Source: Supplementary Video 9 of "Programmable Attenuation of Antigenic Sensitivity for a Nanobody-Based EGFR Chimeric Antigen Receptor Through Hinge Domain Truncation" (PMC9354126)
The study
The authors build chimeric antigen receptors (CARs) that recognise human EGFR through a camelid single-domain antibody (sdAb021), vary the length of the CD8 hinge between binder and membrane, and test how the CAR-T cells respond to cells carrying EGFR.

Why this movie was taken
It is one of a set of triple co-cultures in a 96-well plate. Primary human T cells carrying the sdAb021-22CD8h-BBz CAR (hinge cut to 22 amino acids) are mixed with SKOV3 ovarian tumour cells and healthy-donor human dermal fibroblasts (HDF); both targets express EGFR. Companion movies use untransduced T cells or 45- and 34-amino-acid hinges. Red: nuclear mKate2 in SKOV3. Green: GFP marker of CAR-T cells. HDF are unlabelled, seen only in the transmitted-light image. A broad diffuse green haze is already present at time 0; the paper does not explain it. Single panel, IncuCyte live imaging; printed clock 0 to 6 days. The caption says every 2 h, but 38 frames suggest about 4 h. Scale bar 400 µm; field 1.75 × 1.29 mm.

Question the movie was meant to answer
What happens to the tumour cells, the fibroblasts and the T cells over six days together?

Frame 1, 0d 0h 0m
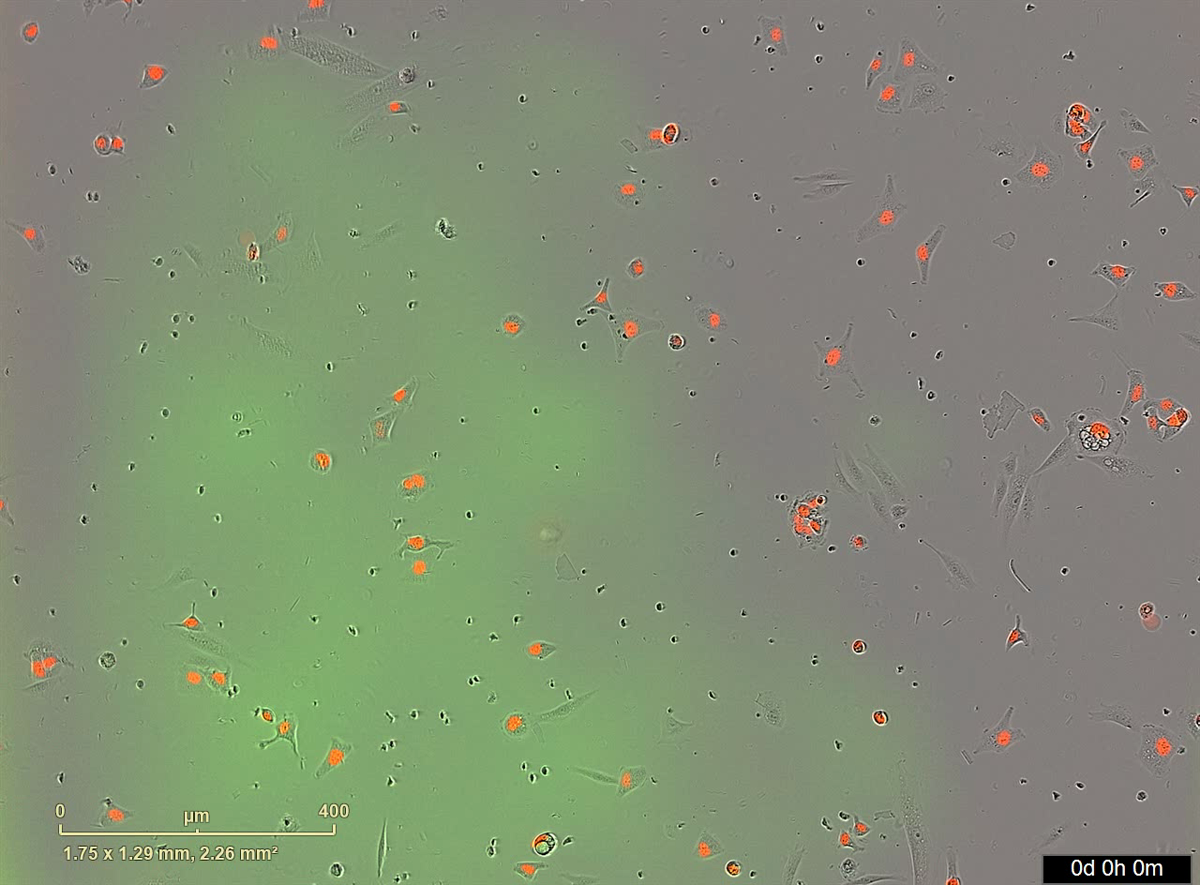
Three human cell types share this well, and the question is which targets the CAR-T cells will kill. SKOV3 tumour cells and dermal fibroblasts both display EGFR; SKOV3 is generally known as a high expresser, and normal fibroblasts usually carry less. When sdAb021 binds enough EGFR, the CAR's 4-1BB and CD3ζ domains should drive the T cell to release perforin and granzymes, secrete cytokines and divide. The 22-amino-acid hinge probably limits how easily the binder reaches its epitope across the cell-cell gap, so it may raise the antigen density needed for triggering. That could spare fibroblasts, or blunt tumour killing too.

At the start, the culture is sparse and largely unengaged. SKOV3 cells, marked by mKate2 nuclei, are mostly attached and spread, singly or in small groups; a few are rounded, which could mean division, incomplete attachment or death. Slender, unlabelled spindle cells lying flat between them are probably fibroblasts, though a tumour cell with weak mKate2 could pass for one. Small round cells scattered singly are most likely T cells; they have not gathered into the clusters typical of activation. The diffuse GFP-channel haze does not resolve into cells, so it cannot be read as CAR-T abundance.

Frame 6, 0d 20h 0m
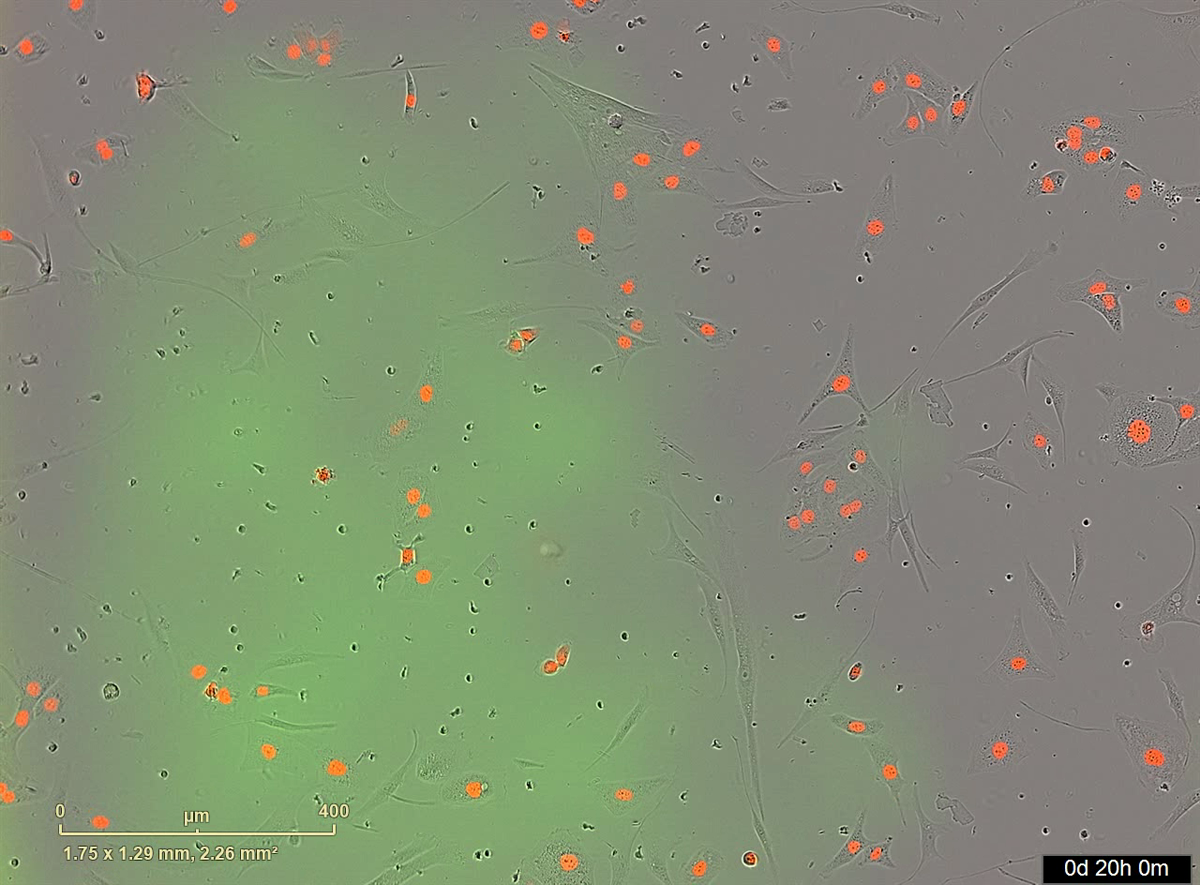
Attachment and spreading dominate the first 20 hours, with no sign yet of broad CAR-driven killing. The compact SKOV3 clumps flatten mostly within the first 4–8 hours into islands of separate, evenly spaced nuclei, and a rounded, vacuolated tumour cell opens into a very broad, flat one. Much of the early rounding was therefore incomplete attachment, as integrin adhesions and the actin cortex had yet to pull the cells flat. The unlabelled spindle cells lengthen, move and send out long processes, as healthy fibroblasts do.

SKOV3 nuclei keep their mKate2 and become modestly more numerous; some close pairs are probably recent daughters. A few tumour cells are shrunken or rounded, including one that collapsed by about 8 hours and never re-spread, so it is probably dying, but nothing shows that a T cell caused it. T cells remain small and scattered, without clusters or obvious expansion. Triggering may be weak with this short hinge, or too few T cells may have met targets yet.

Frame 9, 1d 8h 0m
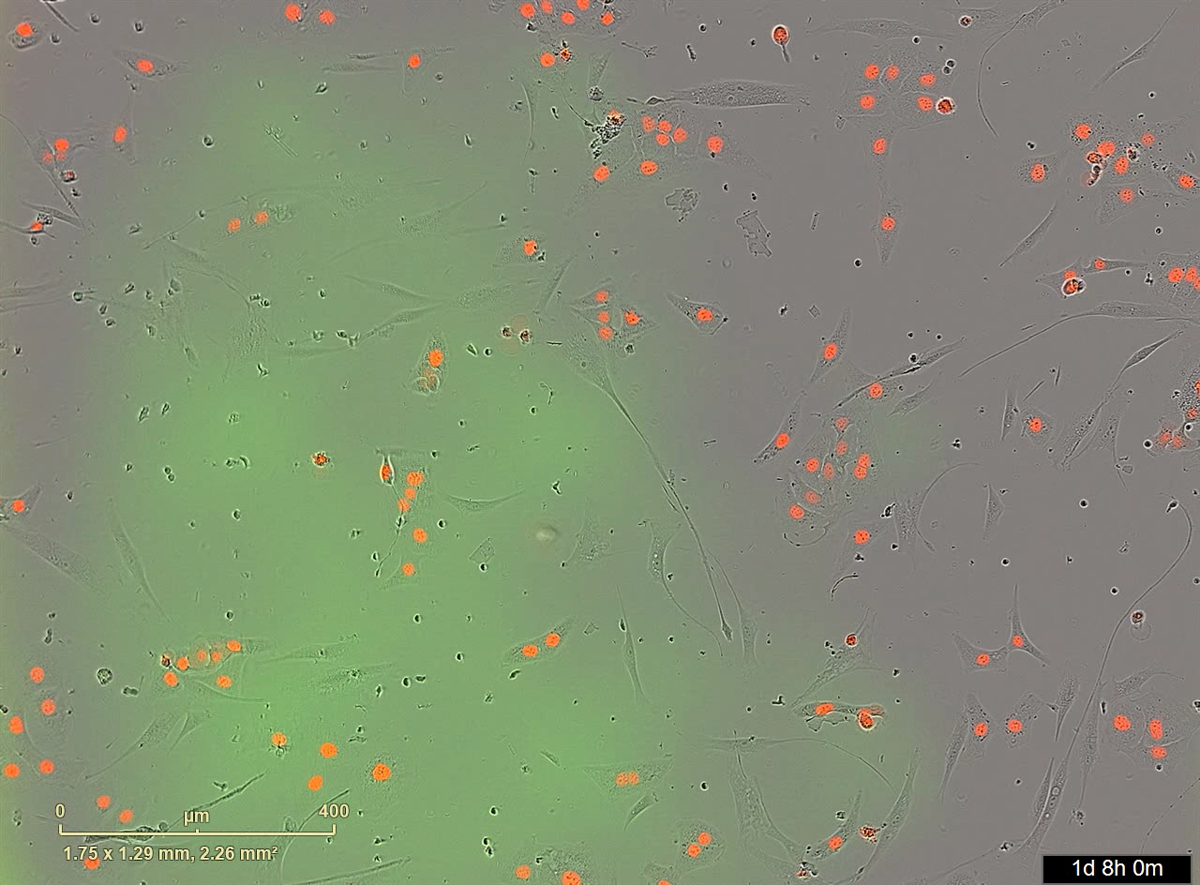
Tumour growth is outpacing tumour loss, so the CAR-T cells are not yet controlling the SKOV3 population. Proliferation is now visible directly: one flat SKOV3 cell rounds up by 24 hours and is replaced by two smaller nuclei that have moved apart by 28 hours. mKate2-positive nuclei increase clearly across the field, by roughly a quarter in 12 hours, and the islands gain nuclei, some of them dim. These are probably new daughters still rebuilding their nuclear mKate2 pool, though reporter loss in a stressed cell could look the same.

A few tumour cells do die. One rounded SKOV3 doublet breaks up at 24 hours, swells pale mKate2-tinged balloons by 28 hours and is nearly empty of reporter by 32 hours, as when nuclear contents escape a failing cell. A small body is already pressed against that doublet at 20 and 24 hours, so T-cell contact before death is plausible, but the GFP haze hides its identity. A blebbed clump also appears beside an upper island. With 4-hour sampling, CAR killing and spontaneous death cannot be told apart.

Fibroblasts stay elongated and migratory, with no obvious loss. T cells remain dispersed, without the large clusters expected of strong activation.

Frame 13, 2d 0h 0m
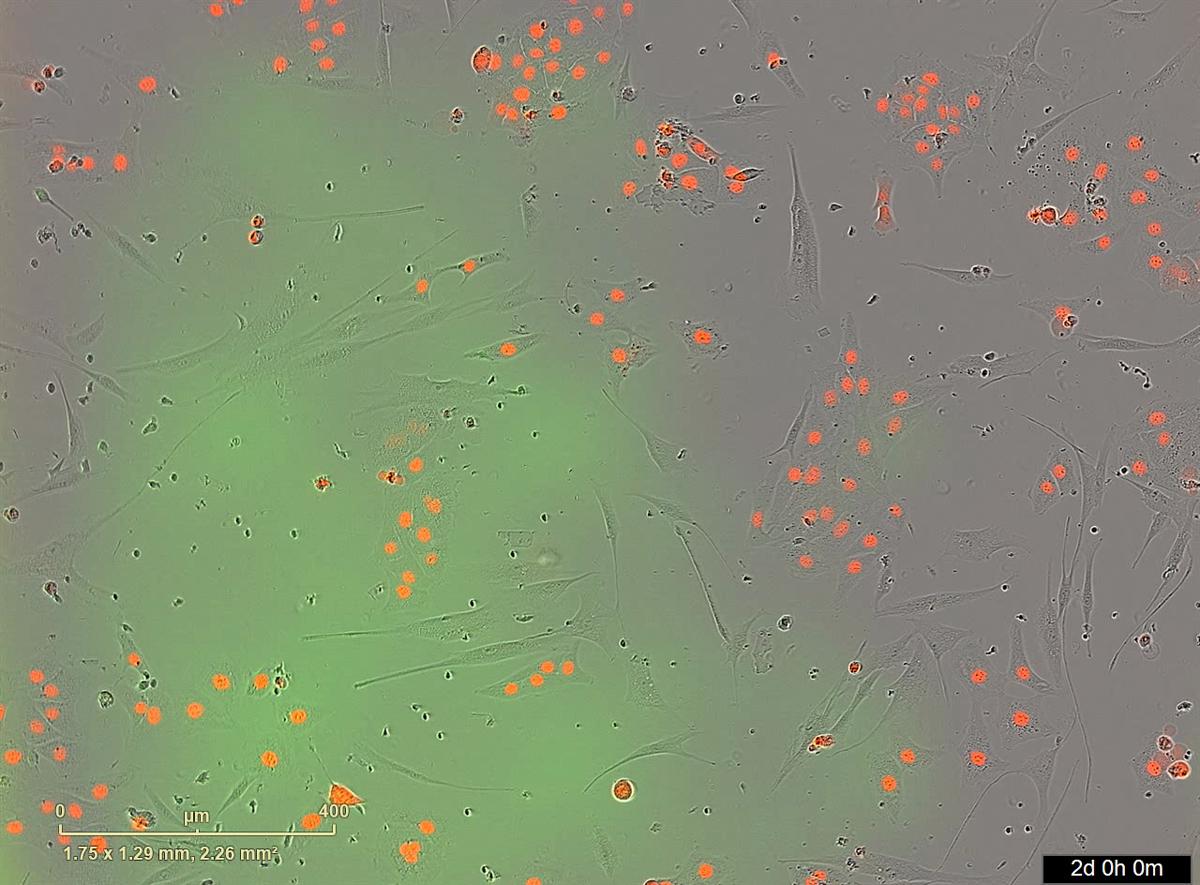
SKOV3 division still outpaces tumour-cell death, so any CAR-T killing remains too weak or local to restrain the population. The right-central island grows from about a dozen mKate2-positive nuclei to about twenty. A tumour cell there rounds up at 36 hours, and another does so above the island at 44 hours; close nuclear pairs follow at both sites. At 48 hours a nearby isolated cell is caught dividing: its two halves pull apart with mKate2 throughout them, as expected once the nuclear envelope breaks down. Many dim island nuclei have brightened, supporting the earlier recovering-daughter interpretation.

Scattered tumour cells still die. One rounded cell gradually loses mKate2 while small dark bodies sit on it, and another blebs beside the upper-right island. Those bodies could be T cells or apoptotic fragments, so the killer is unresolved.

Fibroblasts keep migrating and spreading; one carries a granular cluster, probably debris, for about 12 hours. Probable T cells remain dispersed, without activation clusters.

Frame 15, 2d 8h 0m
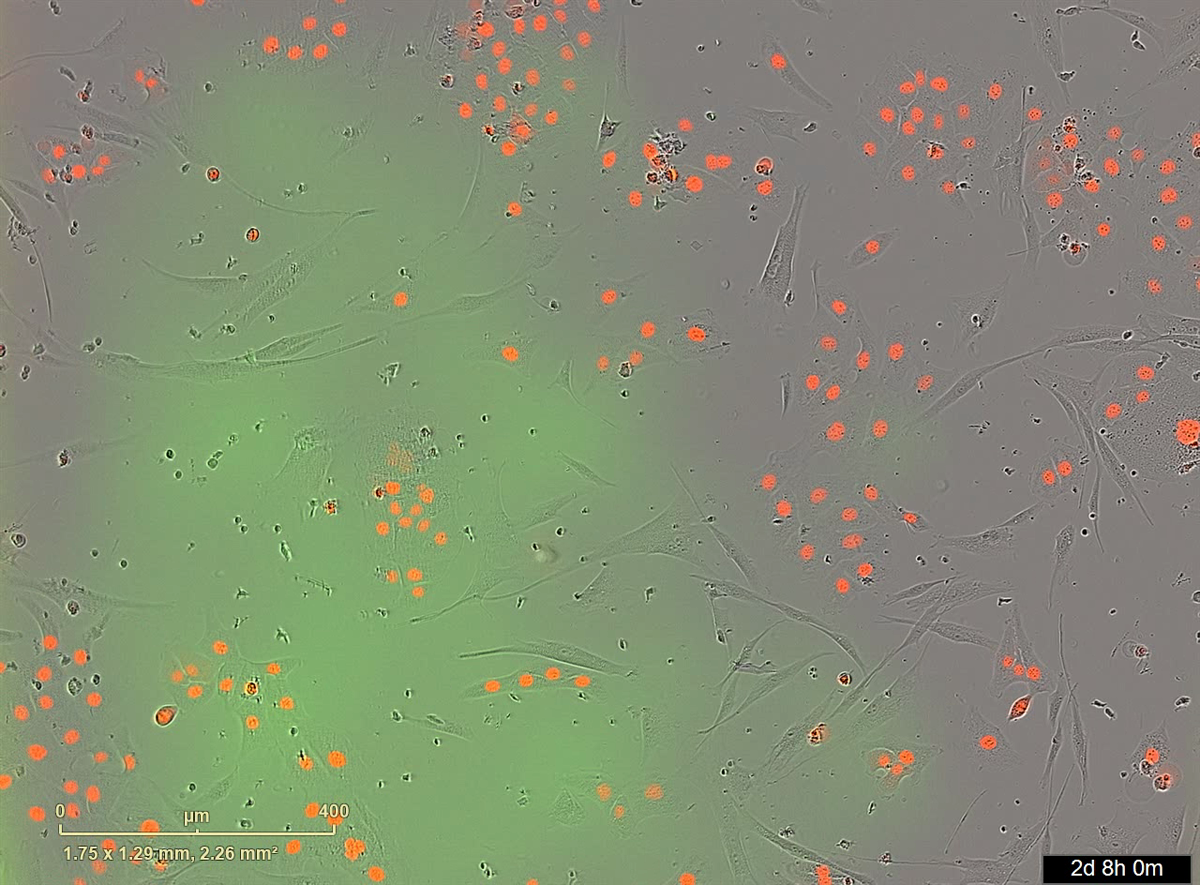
SKOV3 cells keep dividing faster than they die, while death stays scattered. The daughters of the cell caught dividing at 48 hours have separated by 52 hours: one sits alone, re-spread, and the other appears to join the upper-right island. A rounded cell near the lower centre has also divided by 52 hours, but into three dim nuclei, one clearly smaller than the others. They lie apart and stay separate at 56 hours, so this was probably a three-way or otherwise abnormal mitosis, which is common in aneuploid tumour cells. The right-central island gains no nuclei, but its cells spread apart.

Tumour cells with attached small bodies still die beside the upper-right island. One shows a swollen, clear membrane bleb at 52 hours, then a shrunken mKate2 remnant at 56 hours. Such ballooning fits loss of membrane integrity, which perforin could cause, but spontaneous death could too. The dark cluster in the upper-centre island persists, and could be T cells or apoptotic debris.

Fibroblasts remain elongated and motile, even where small bodies touch them. Probable T cells show no clear field-wide expansion.

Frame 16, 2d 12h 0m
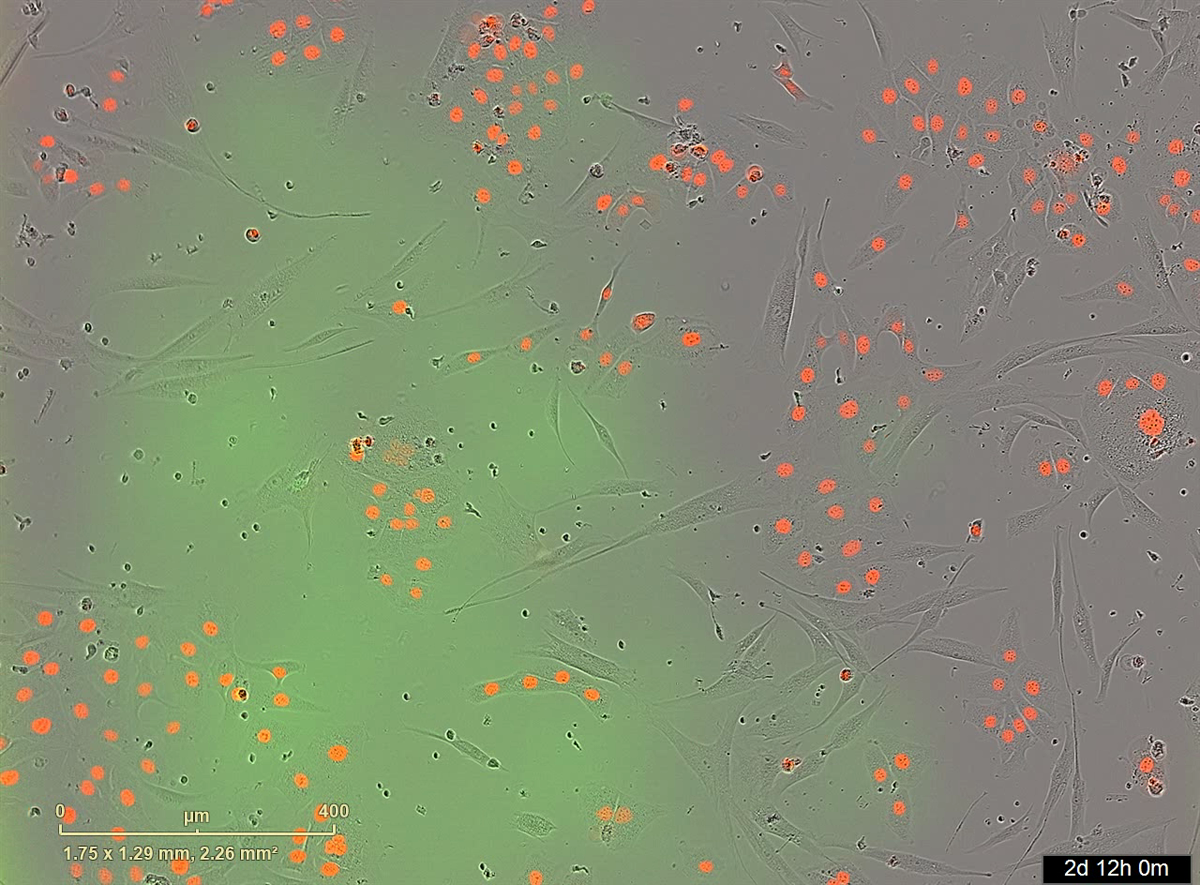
SKOV3 growth still outpaces death, and any T-cell control stays local at most. The upper part of the right-central island gains about three nuclei, including close, dim pairs that are probably new daughters. Toward the lower right, a rounded mKate2-bright tumour cell is gone and its group has grown from about five nuclei to seven, so that rounding was probably mitosis. The giant SKOV3 cell at the right has one oversized nucleus and granular cytoplasm. It is probably polyploid, having copied its DNA without dividing.

Death remains patchy. In the upper-right island, two pale, swollen mKate2 patches give way to one speckled nucleus ringed by dark bodies, as if a damaged cell were shrinking. A shrunken tumour cell with attached bodies also appears beside the left-central island. Near the lower centre, the three-nucleus family is down to two nuclei beside a dark remnant with a pale balloon, so the smallest daughter has probably died of an unequal share of chromosomes, a death that needs no T cell. T-cell attack and spontaneous apoptosis both still fit the others.

Unlabelled fibroblasts stay elongated; several now occupy a gap that held one, through migration or division. Probable T cells still form no large clusters.

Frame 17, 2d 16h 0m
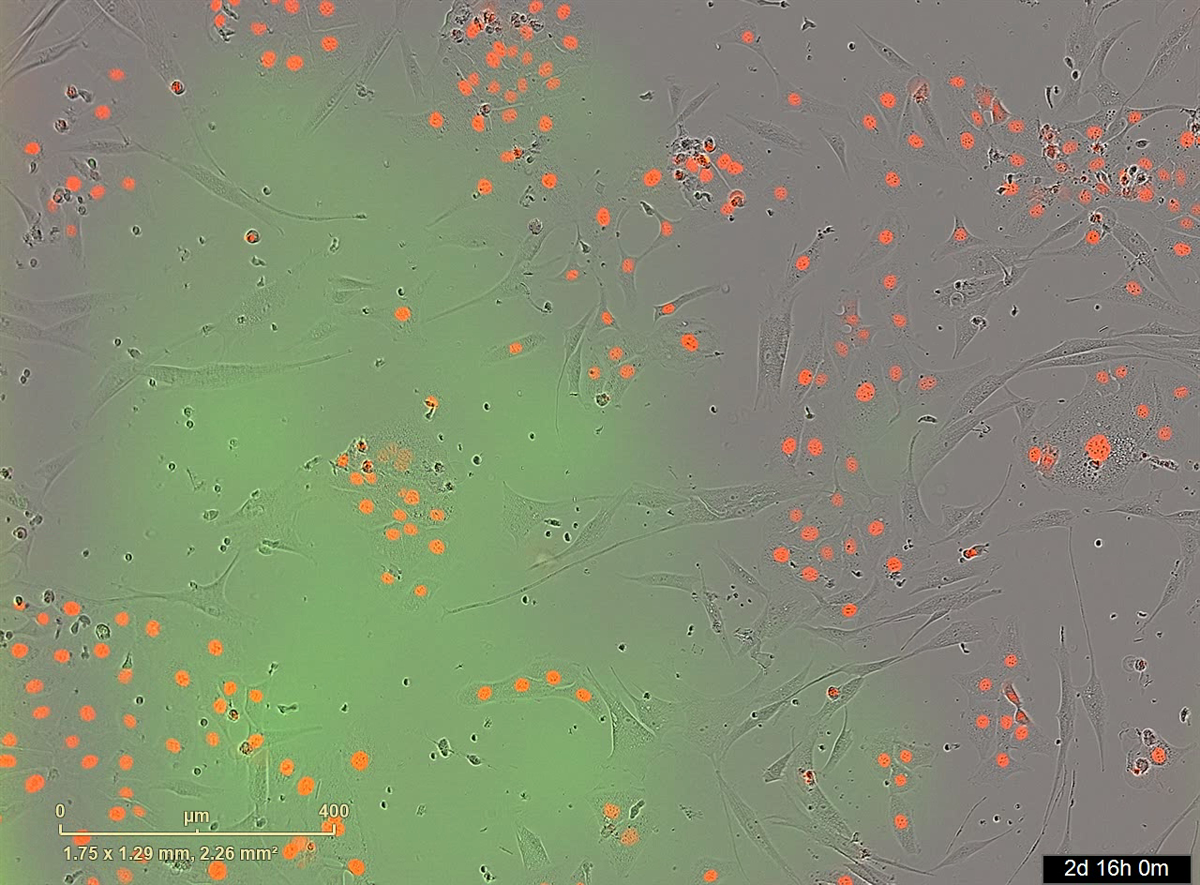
Tumour-cell death is becoming more concentrated within particular SKOV3 islands, though division still keeps the population level or slightly rising. In the upper-right island, the speckled nucleus seen at 60 hours is no longer recognisable. In that area there are now faint mKate2 smears and several shrunken, mKate2-positive bodies among dark, rounded ones, as expected when nuclei break up and cells bleb. Dark clusters also thicken in both upper-centre islands. This could be T cells gathering and killing locally, with cytokines drawing in more, or apoptotic debris collecting where tumour cells are dense. GFP resolves no T cells at these sites, so the choice stays open.

Tumour cells elsewhere are still cycling. In the lower-right group one SKOV3 cell is caught finishing division, its two mKate2-filled halves joined by a narrow waist. Beside the giant, probably polyploid SKOV3 cell, one nucleus of a formerly intact pair has drawn up and turned patchy while its partner stays whole; mitosis explains that as well as early death does. The lower right-central island also gains a few dim nuclei. Fibroblasts remain spread and motile, even with small bodies attached, showing no matching wave of death.

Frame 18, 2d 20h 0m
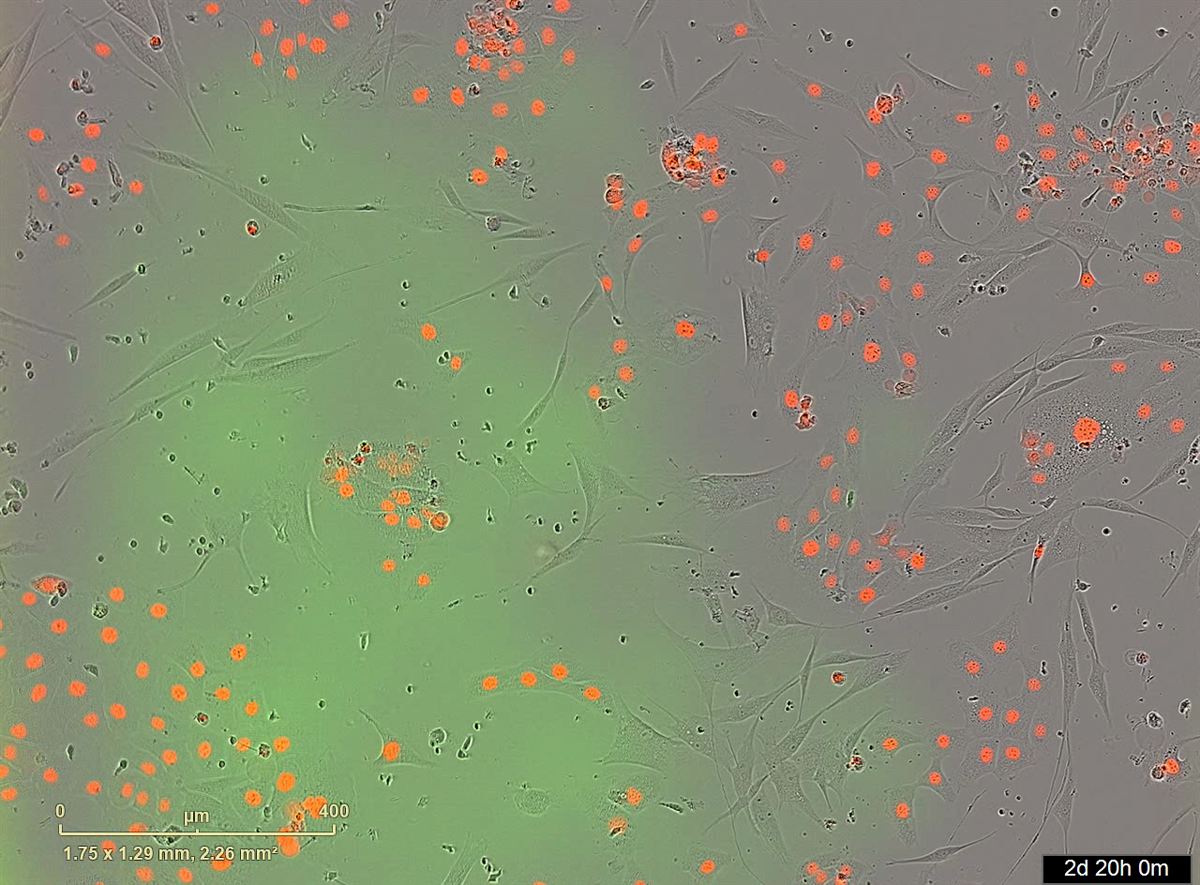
Tumour-cell death is spreading beyond the crowded islands, and it still spares the fibroblasts. In the right-central group, one SKOV3 cell has collapsed beside pale mKate2-tinged balloons. Going from a flat cell to fragments within 4 hours fits caspase-driven contraction and blebbing, followed by membrane failure, which perforin and granzymes could trigger. Two rounded, patchy mKate2-filled bodies beside a surviving nucleus nearby could be another death or a cell just finishing division. A small elongated body in that group carries GFP above its surroundings, so at least one probable CAR-T cell is now among the tumour cells, although no attack is seen.

The two upper-centre islands have pulled into tight knots of rounded tumour cells and dark bodies, probably because injured cells are losing adhesion, perhaps with T cells among them. Ballooned mKate2 bodies multiply at the upper right.

Division still replaces most losses. Beside the giant cell, the former pair is now four smaller, dimmer nuclei, two still patchy, so that change was mitosis. The lower-left and lower-right SKOV3 groups stay flat and well populated, so control is uneven. Fibroblasts remain elongated and motile between the dying cells, consistent with selectivity for high EGFR, though SKOV3-specific fragility could also contribute.

